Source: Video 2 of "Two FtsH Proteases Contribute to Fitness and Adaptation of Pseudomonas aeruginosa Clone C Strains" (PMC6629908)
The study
The authors delete one or both ftsH protease genes (ftsH1 on the core genome, ftsH2 on a genomic island) in the river-water isolate SG17M and compare the mutants with wild type, including in biofilms grown under continuous flow in microfluidic chambers.

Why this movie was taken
It is part of the description of flow-cell biofilms at 21°C, which were grown for 7 days in the paper's matching figure. Bacteria carry a chromosomal GFP tag (green) and are imaged by confocal laser scanning microscopy. Propidium iodide marked dead cells in the related figure; whether it was used here is not stated. The file has no descriptive caption; from the order in the text it is probably the ftsH2 deletion mutant, with Video 1 the wild type, but this is unsure. One square image panel on a dark grey background; a small coloured mark at the right edge is cut off and unexplained. Frame interval and scale are not given.

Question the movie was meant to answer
How are the bacteria arranged in different parts of the biofilm, and what, if anything, changes over time?

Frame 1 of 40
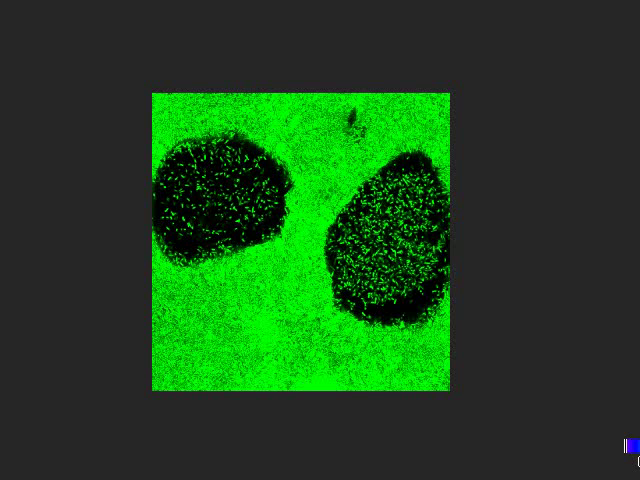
A Pseudomonas aeruginosa clone C biofilm has built a nearly continuous mat of GFP-tagged cells around two compartments where cells are much sparser. In such biofilms generally, a matrix of polysaccharide, protein and extracellular DNA holds cells together while flowing medium brings nutrients. FtsH, a membrane-anchored, ATP-driven protease, removes damaged membrane proteins and adjusts levels of some regulators. Clone C carries a second copy on a genomic island, and the study asks what each copy contributes; this strain is probably the ftsH2 mutant, though that is unconfirmed.

In the mat, cells are packed so tightly that their GFP merges and they cannot be counted. Inside the compartments, each at least 20 rod lengths across, single rods are resolved with varied orientations, more crowded in one than the other, and largely cell-free strips separate parts of these populations from the wall. This would suit the hollowing of P. aeruginosa microcolonies before seeding dispersal, when swimming cells appear in a matrix-poor centre and unswollen space around them is filled by dead cells and extracellular DNA (PMC2654510), neither of which GFP would show. Alternatively, these could be fluid-filled voids colonised from outside, or regions of dilute matrix holding cells in place. One frame cannot show motility; whether the rods change position while the mat holds still will help separate these possibilities.

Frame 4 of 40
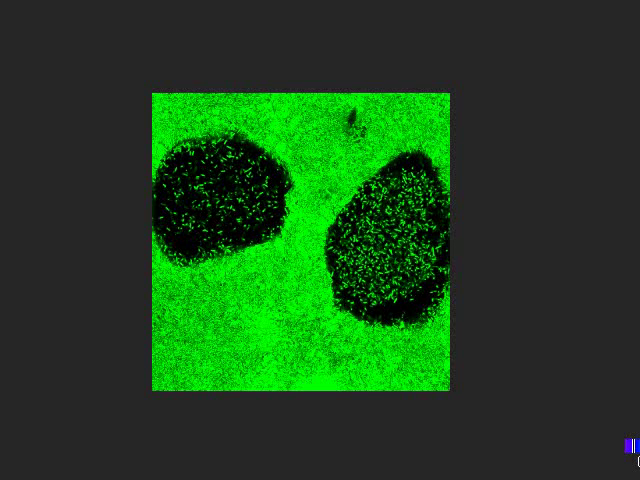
The GFP-tagged cells inside both compartments are jostling close to where they lie, while the mat around them holds firm. Many rods can be found again in the next frame, shifted or turned by only about a fifth to a third of their own length, and over three frames these small moves change most of the pattern. The walls and the small gap in the mat keep their shape, so the sample is not moving or going out of focus.

This rules out a rigid gel locking the compartment cells in place. Steps this short do not show free swimming either: P. aeruginosa swims at about 30 µm/s in liquid (PMC13188907), which would carry cells many body lengths between frames unless the frames are only tens of milliseconds apart. Brownian jostling, or flagellated cells hemmed in by soft matrix, fits better. There is no common drift, so flow is not flushing the cells.

The more crowded compartment stays more crowded, and the nearly cell-free strip along its wall has not filled. The rods on the strip's far side keep their places, so they belong to the fixed wall.

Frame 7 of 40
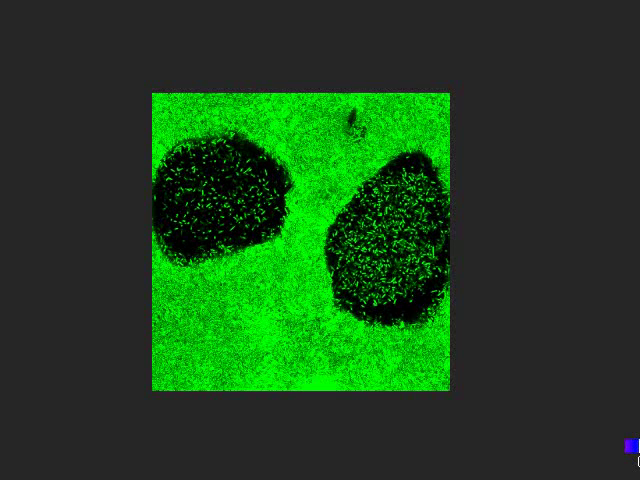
The loose cells keep jostling without changing where the population as a whole sits. Rods again shift by a fraction of their length per frame, and their spread widens roughly in step with the number of frames elapsed, as in a random walk, with no sign of the straight runs of swimming cells. Rods in the crowded compartment shift somewhat less than those in the sparser one, probably because neighbours or residual matrix hinder them.

Some rods also fade from view between frames, as expected if they turn or move slightly in depth; a minority of fast cells could be hidden among these. Neither compartment visibly empties, so gains and losses in this optical plane roughly balance.

The mat's structure, the compartment walls and the small gap stay in register. The mat's GFP has dimmed by about 6% since the start, probably by bleaching, since nothing in its arrangement changes. The held-together mat and the mobile interior cells look like two distinct physical states of the same biofilm. No wall breach or outflow is visible.

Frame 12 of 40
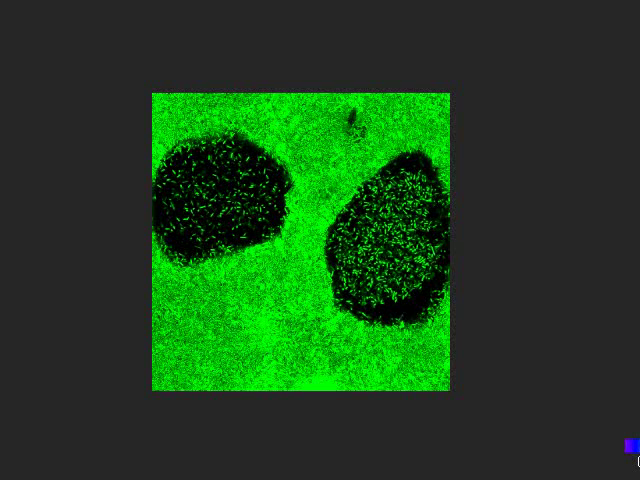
The biofilm holds the same arrangement: the loose GFP-tagged rods jostle in place, while the mat, the compartment walls and the small gap stay put. Crowding in the two compartments flickers without either filling or widening.

The persistent difference in crowding does not show that the compartments are isolated. Cells that move a fraction of a body length per frame could not cross the mat between them in this time, so the populations would stay different whether or not a passage exists above or below this plane.

A poorly occupied margin lines much of the wall in both compartments, broadest at one side of the crowded one. The cells fringing the wall itself are immobile, so the system has three zones: fixed wall, nearly empty margin and jostling interior. The margin could hold fluid, matrix or GFP-negative dead cells; nothing labelled here reports which. Residual matrix within the crowd could also keep the loose cells together.

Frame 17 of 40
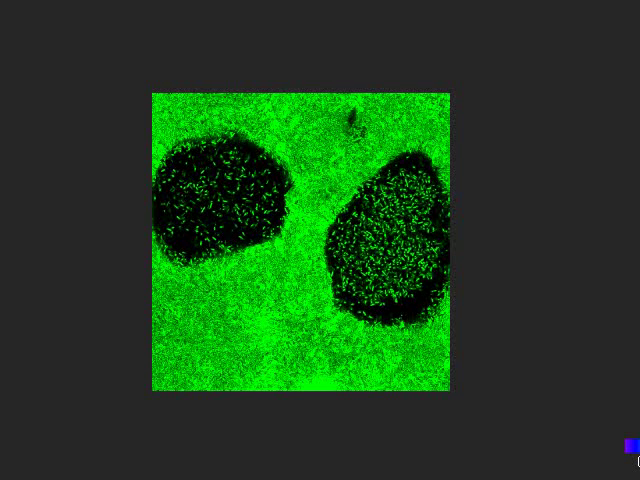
The system stays in the same state: loose GFP-tagged rods jostle by a fraction of their length per frame within both compartments, while the surrounding mat, walls and small gap hold their form. The nearly cell-free strip remains open, and the crowded population keeps its numbers.

The unchanged mat structure suggests that the movie covers a short time relative to growth and matrix remodelling, probably well under a cell doubling. The mat's GFP is now about a tenth dimmer than at the start, and because its cells have not moved or thinned, bleaching is the likely cause.

Rod orientations stay mixed, with no lasting swirl, stream or alignment, so neither bulk flow nor coordinated group movement is evident. Small, undirected steps fit Brownian jostling, or cells that beat their flagella while held up by surrounding gel, as P. aeruginosa does when it pauses in soft agar (PMC13188907). The compartments could be an earlier product of hollowing, but no cells are seen detaching from the walls, so their formation is not captured here.

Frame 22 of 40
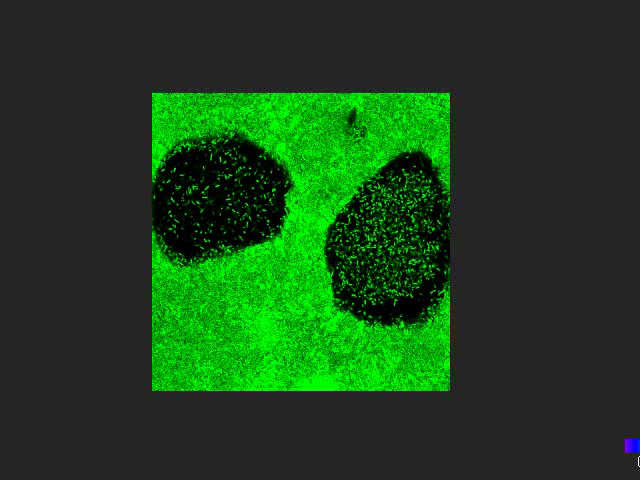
The sparser compartment has thinned slightly: about a tenth fewer rods are in focus than at the start, even after allowing for the mat's dimming, whereas the crowded compartment keeps its numbers. Loose cells have probably shifted out of this thin optical plane, although bleaching of faint rods may add to the loss. No wall opens and no stream of cells leaves, so this is not evidence of dispersal.

The rest holds: the mat, compartment walls and small gap stay fixed, and the loose rods go on jostling over a fraction of a body length per frame.

Unevenness within each compartment also lasts. The crowd's edge along the nearly cell-free strip stays in place, one corner of the sparser compartment remains thinly populated, and the fixed cells on the strip's far side keep their positions. Slow local movement is enough to preserve such differences over this many frames, so they need no barrier. Over a longer time the same jostling should blur them, so the empty spaces are either recent or kept open by something unlabelled.

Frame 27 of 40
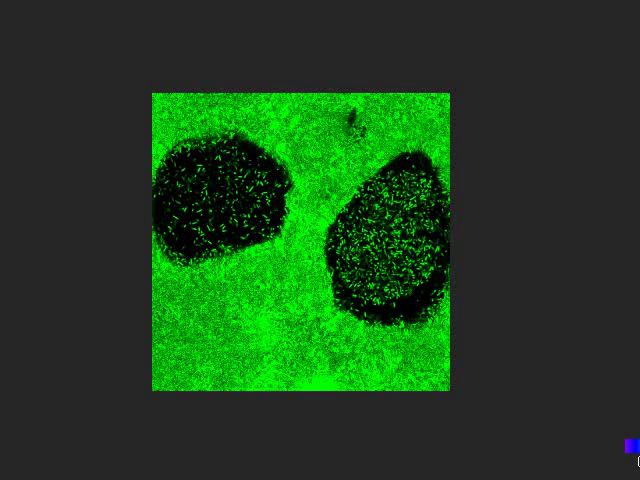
The biofilm stays in its steady state: the loose GFP-tagged rods jostle locally, while the mat, compartment walls and small gap hold firm. The sparser compartment remains slightly thinner than at the start and the crowded one unchanged, with no sign of wall breakdown.

The crowded population's edge along the nearly cell-free strip keeps its position to well within one rod length. The strip is about five rod lengths wide where it is broadest, counting the fixed fringe of the wall. At the rods' measured pace, a random walk would have spread them by only about one rod length so far, so an open strip is expected even if nothing blocks it. What needs explaining is how the strip formed, and weak cohesion of the crowd or a surrounding layer of unlabelled material are both possible.

Dim rods among the bright ones are probably cells slightly above or below the focal plane. Movement in depth and turning would help explain why individual rods are lost after a few frames without long-distance swimming.

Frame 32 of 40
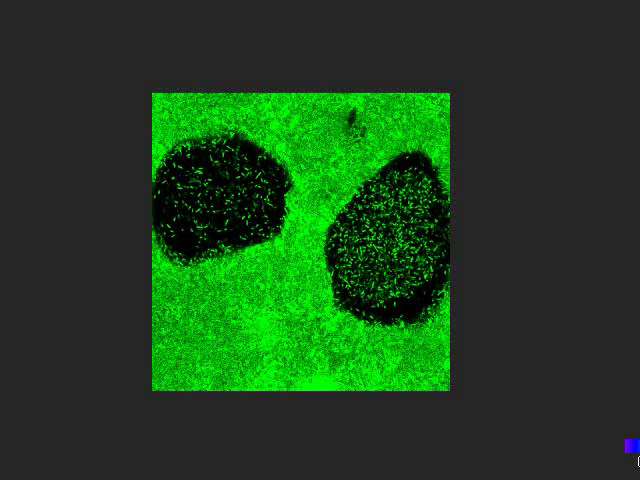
The system does not visibly change. The mat, both compartment walls and the small gap hold firm while the loose GFP-tagged rods shift by a fraction of their length per frame. The difference in crowding persists, and neither population shows a further loss that would indicate dispersal.

The crowd's boundary with the nearly cell-free strip wavers by about a fifth of a rod length, no more than in earlier frames, so the rods along it are exchanging places without advancing. The middle of the strip stays almost unvisited, while nearly every spot inside the crowd has by now held a rod. That contrast fits a crowd of slowly jostling cells beside a space they have not had time to explore, or one they cannot enter because of matrix or dead cells without GFP. The frames do not separate these. Brownian jostling and flagellar movement held back by matrix also remain open, but free swimming by most cells looks unlikely.

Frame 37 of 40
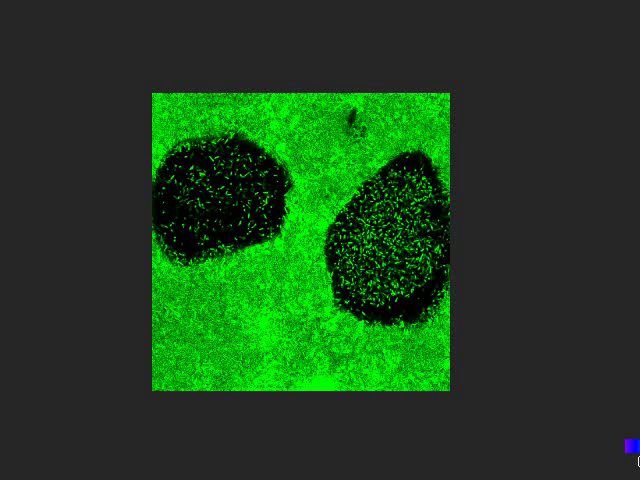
The biofilm keeps its steady state, with the mat, walls and small gap fixed while the loose GFP-tagged rods jostle in place. The sparser compartment stays about a tenth thinner than at the start, with no further fall, so dispersal is still not shown.

The crowded population's edge sits very slightly farther from the wall at the end of this interval, by a fraction of a rod length, after sitting slightly nearer a few frames before. Single rods moving in or out of focus at the boundary are enough to explain this, and the margin beside the neighbouring side wall is no darker than a few frames ago. I read neither as a retreat of the population.

A crowd whose members jostle while its outline hardly moves would fit loose cohesion by weak residual matrix. It would equally fit slow random movement seen over a short time, with or without unlabelled material in the strip. The mat has continued to dim gently without changing form, as bleaching would do.

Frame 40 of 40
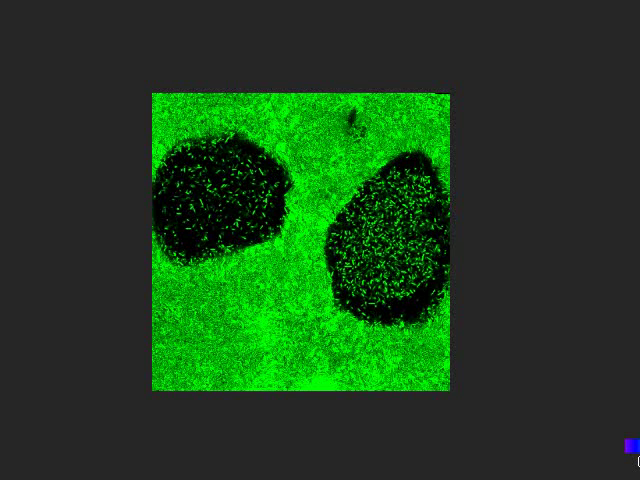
The biofilm ends the recording nearly as it began: a firmly held mat of GFP-tagged cells encloses two compartments of loose rods that jostle over a fraction of their length per frame. The mat's walls and small gap are unchanged and the crowded population keeps its numbers. The sparser one ends about a tenth thinner in this plane, most of that change having come in the first half. The nearly cell-free strip stays open, its edge having wavered without advancing or retreating.

The movie therefore shows two coexisting states, fixed and locally mobile. Loose cells inside firm walls would fit hollowing before seeding dispersal, but neither the hollowing nor any escape is captured. The short, undirected steps argue against most cells swimming freely, unless the frames are very close in time. Weak residual matrix, or dead cells and DNA without GFP, may hold the loose cells back, but plain Brownian jostling would look the same. Any role for FtsH2 needs matched comparison with wild type and confirmation of this strain.

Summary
A Pseudomonas aeruginosa clone C biofilm, probably the ftsH2 mutant, keeps its cells in two physical states. Most GFP-tagged cells form a dense, fixed mat, in which matrix probably holds them together. Two compartments within it contain loose rods, one more crowded than the other. From frame 1 to frame 40 these rods jostle: between consecutive frames they shift or turn by only about a fifth to a third of a rod length, in no common direction, and after five or six frames the pattern is new. Their spread grows like a random walk. The compartment walls, the rods fringing them and a small gap in the mat stay put, so the sample itself is not moving.

The crowded population keeps its numbers. The sparser one thins by about a tenth in this plane, mostly before frame 25. The nearly cell-free strip beside the crowd stays open and its edge does not advance. The mat's GFP falls by about 14%, fastest in the first ten frames, while its structure is unchanged; this is probably bleaching. Real elapsed time is unknown.

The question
The movie answers this partly. The arrangement is clear in every frame: densely packed, fixed cells surround two sparser compartments of separate, variously oriented rods, with poorly occupied margins between the loose rods and much of the walls. What changes is local: rods rearrange by small, undirected steps, slightly smaller in the crowded compartment.

The movie does not show compartments forming, walls opening or cells dispersing. P. aeruginosa swims at about 30 µm/s in liquid (PMC13188907), so most of these cells are not swimming freely unless the frames are only tens of milliseconds apart; a fast minority cannot be excluded. The companion movie, probably wild type, also shows a cavity in which rods move as a cluster ringed by empty space, while the cells outside stay fixed. This arrangement is therefore not evidence of a mutant effect, and the two views are not matched well enough to show what FtsH2 contributes.

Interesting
First, loose cells move like a random walk inside what looks like a dispersal cavity. In PAO1, swimming cells occupy such cavities (PMC2654510). Here they may be non-motile and jostled by Brownian motion, or motile but hemmed in: in soft agar P. aeruginosa pauses with its body nearly stationary and reorienting (PMC13188907). I am confident of the short steps, not of the cause. Timed imaging of a flagellar mutant would decide.

Second, the crowd stays separated from part of its wall by a nearly cell-free strip. At the measured pace the rods would spread less than two rod lengths during the whole movie, against a strip about five wide, so its persistence here needs no barrier. Its existence in a jostling population still needs a cause. In PAO1 microcolonies, dead cells and extracellular DNA fill the space around loose cells (PMC2654510); that is my preferred guess. Dead-cell and DNA stains, plus tracer beads, could test it.

Third, the compartments keep different cell densities. Such slow cells could not even this out in 40 frames, so isolation is not shown. Three-dimensional stacks and photoconverting cells in one compartment could reveal exchange.

